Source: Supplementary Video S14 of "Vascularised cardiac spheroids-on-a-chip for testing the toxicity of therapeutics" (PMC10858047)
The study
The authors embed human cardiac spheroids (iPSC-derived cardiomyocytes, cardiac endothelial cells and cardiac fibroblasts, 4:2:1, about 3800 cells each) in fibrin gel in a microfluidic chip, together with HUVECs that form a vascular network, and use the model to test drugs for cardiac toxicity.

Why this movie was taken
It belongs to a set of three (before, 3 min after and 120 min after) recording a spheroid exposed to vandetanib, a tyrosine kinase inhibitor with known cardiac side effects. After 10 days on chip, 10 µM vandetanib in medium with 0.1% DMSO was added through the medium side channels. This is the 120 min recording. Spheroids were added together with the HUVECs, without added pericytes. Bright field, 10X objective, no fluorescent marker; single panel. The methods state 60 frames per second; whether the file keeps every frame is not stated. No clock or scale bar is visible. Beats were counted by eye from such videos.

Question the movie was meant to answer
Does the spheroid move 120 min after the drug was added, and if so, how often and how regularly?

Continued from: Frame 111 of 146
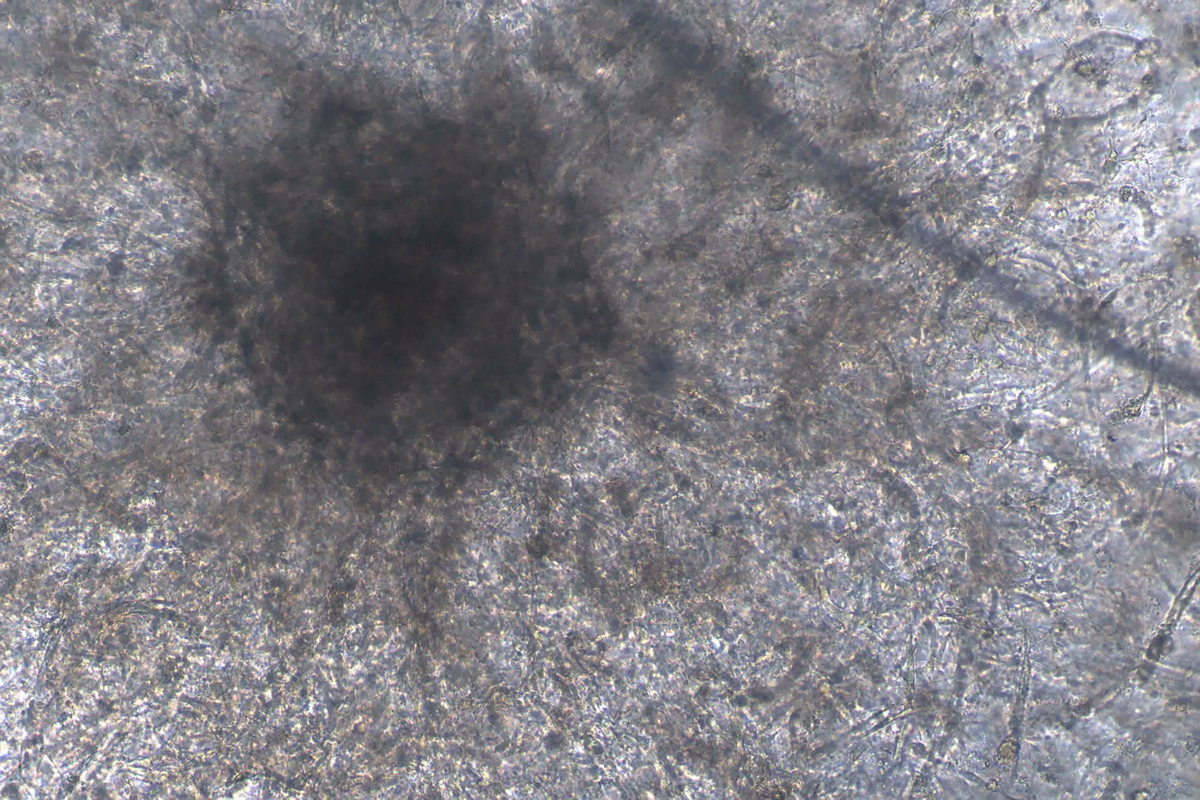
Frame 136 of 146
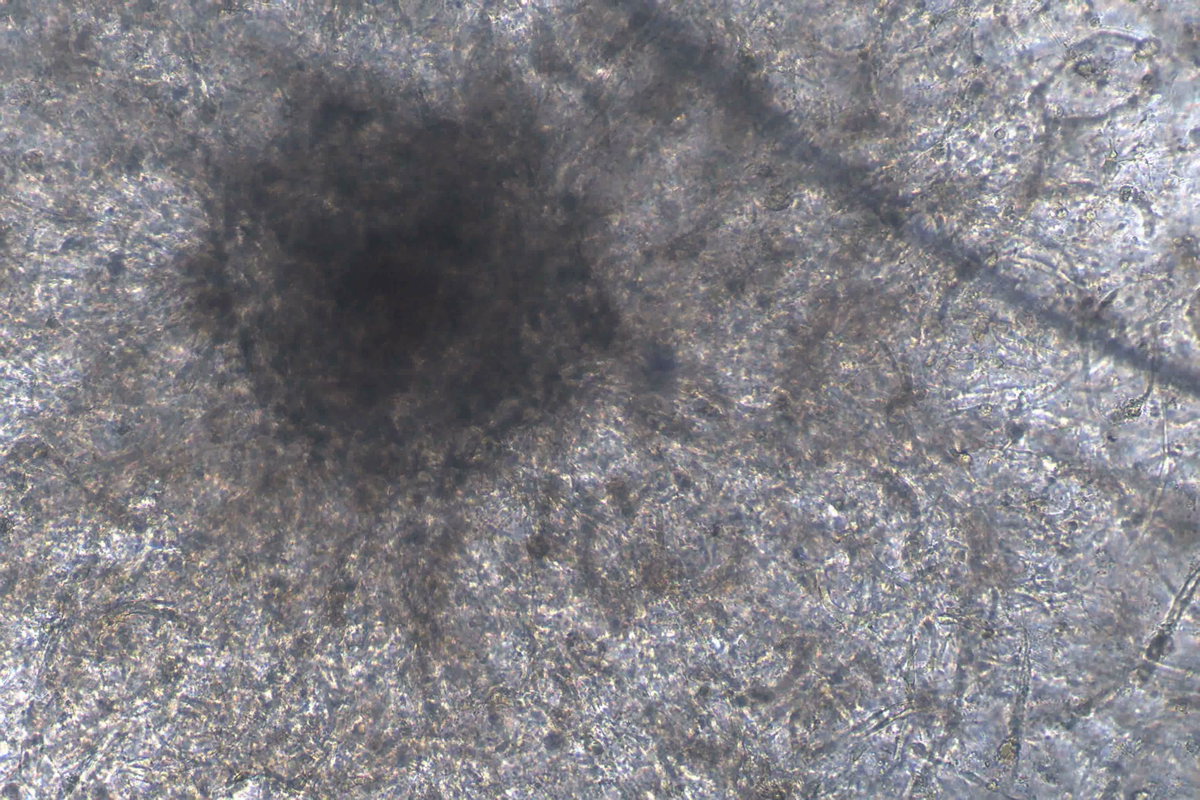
The spheroid beats three more times, at about frames 119 to 120, 128 and 136, after relaxing from the contraction at frame 111. The left-border clusters and the small dark body by its right flank come together and part each time, and the surrounding gel follows. The spacing is still about eight frames. The pull captured at frame 136 is smaller than at frame 120, but the peak of a brief twitch can fall between stored images, so one lower value is not evidence of weakening.

A stable rhythm over this many cycles suggests that one group of cells dominates the pacing and that gap junctions carry its impulse reliably. If conduction were failing, some beats should drop out or move only part of the margin, and none does. The cardiomyocytes are thus still excitable, coupled and contractile, though whether vandetanib has shifted their rate needs the pre-drug recording.

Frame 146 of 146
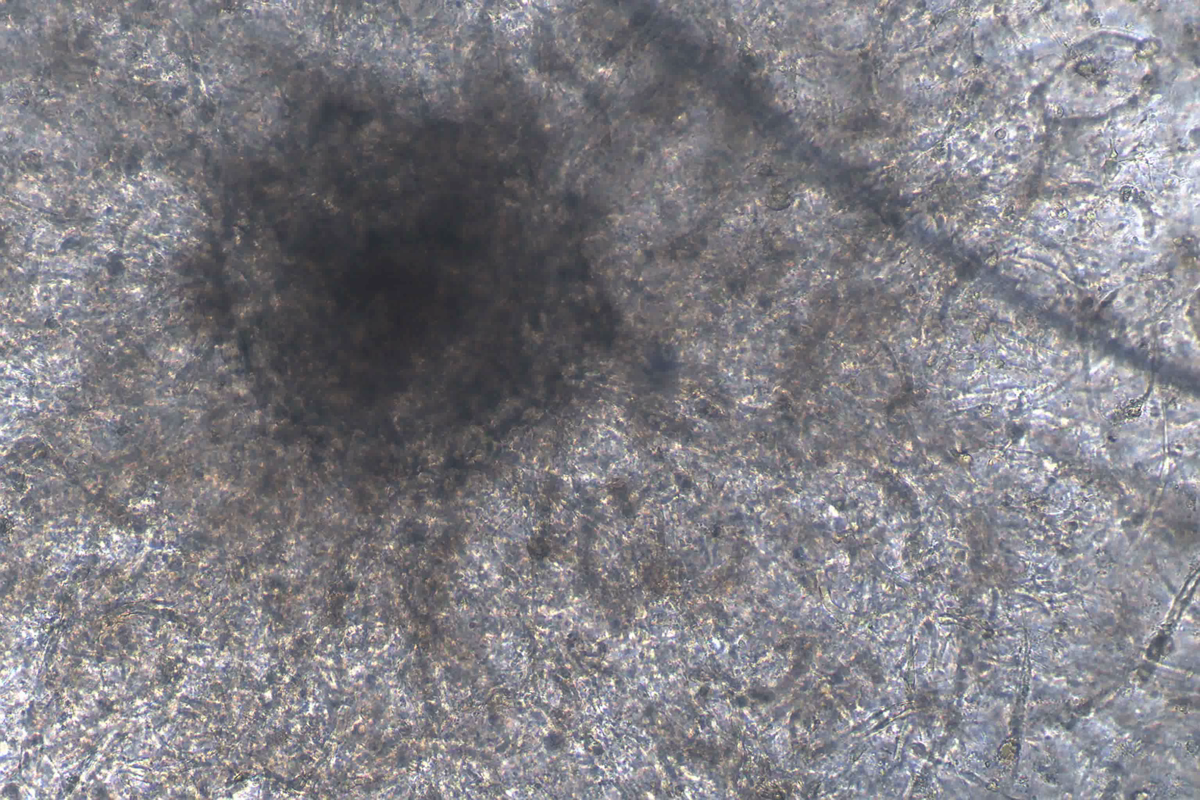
The spheroid ends the recording still beating. It relaxes from frame 136, contracts once more at about frames 142 to 144, and is recoiling in the last two frames, so the file stops in the middle of a relaxation. As before, the left-border clusters and the dark body by the right flank are drawn inward together and then released.

The recording holds 19 contractions, counting the one already under way at the start, spaced about 7.8 frames apart and varying by about one frame. That variation is close to what coarse sampling and repeated images would create, so the rhythm is regular and no beat is missed. The absolute rate depends on the unknown true interval between frames. After 120 min with 10 µM vandetanib the cardiomyocytes therefore still fire, couple and shorten, which shows that at least enough muscle is alive to pull on the gel. It does not exclude slower repolarisation or injury to the other cell types.

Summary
The spheroid is engineered heart muscle: cardiomyocytes packed with fibroblasts and endothelial cells, anchored in fibrin that HUVECs vascularise. It beats throughout the recording. Nineteen times, counting a contraction already under way in frame 1, the left-border clusters, the small dark body by the right flank and the strands below are drawn toward the spheroid and then recoil. The movement is small: the two flanks approach each other by just under 1% of their spacing, easy to miss between still frames. The gel follows from all sides, still about half as far or more at half a spheroid diameter beyond the margin. This needs cardiomyocytes that fire, pass the impulse through gap junctions and shorten together. Pull and recoil fill roughly half of each cycle, and the tissue then rests fully relaxed, without slow tightening. The size of the pull shows no clear loss between frames 10 and 120; later peaks are sampled too coarsely to compare.

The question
Yes, the spheroid moves 120 min after vandetanib, and it moves regularly. Contractions come about every 7.8 frames, for example at frames 10, 19, 34, 57, 80, 111 and 136, varying by about one frame, and none is skipped. The rate in beats per minute cannot be read safely. At 60 frames per second it would be about 460 a minute, far above the roughly 120 a minute reported for cardiomyocyte-fibroblast spheroids at 10 days (PMC7033479). The file repeats images and has probably dropped others. If all three vandetanib recordings run at the same rate, the spheroid contracted about every 6.6 frames before the drug, 11.3 frames at 3 min and 7.8 frames here. That would mean marked early slowing followed by partial recovery. A DMSO spheroid also beat slowly at 3 min (about 12 frames) and faster at 120 min (about 6.5 frames), so the early slowing may come from handling or solvent rather than vandetanib.

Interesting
The spheroid keeps a regular beat at a drug dose well above that needed to block key currents in other work: half-block of hERG at about 1.2 µM, and of sodium current in iPSC-derived cardiomyocytes at about 2.7 µM (PMC5891061). Drug binding in the medium, poor penetration into the tissue, or calcium-driven firing could explain this. I am sure of the beating, not of the reason. Voltage imaging, which would show slower upstrokes or longer action potentials, and drug measurements in the tissue would test it.

The lower margin leads the upper margin by just under one frame in each beat. A wave of excitation starting low could do this, but lower edges also tend to lead in the 3 min recording and in a DMSO control, so line-by-line camera readout is as likely. Turning the chip or faster imaging would decide.

The beating gel strains the slender, vessel-like outlines around the spheroid, which persist despite 120 min with a VEGFR2 inhibitor. Whether rhythmic strain helps HUVECs to survive is a guess, and I cannot tell whether these vessels are open. Dextran perfusion and viability staining, with and without beating, would show it.

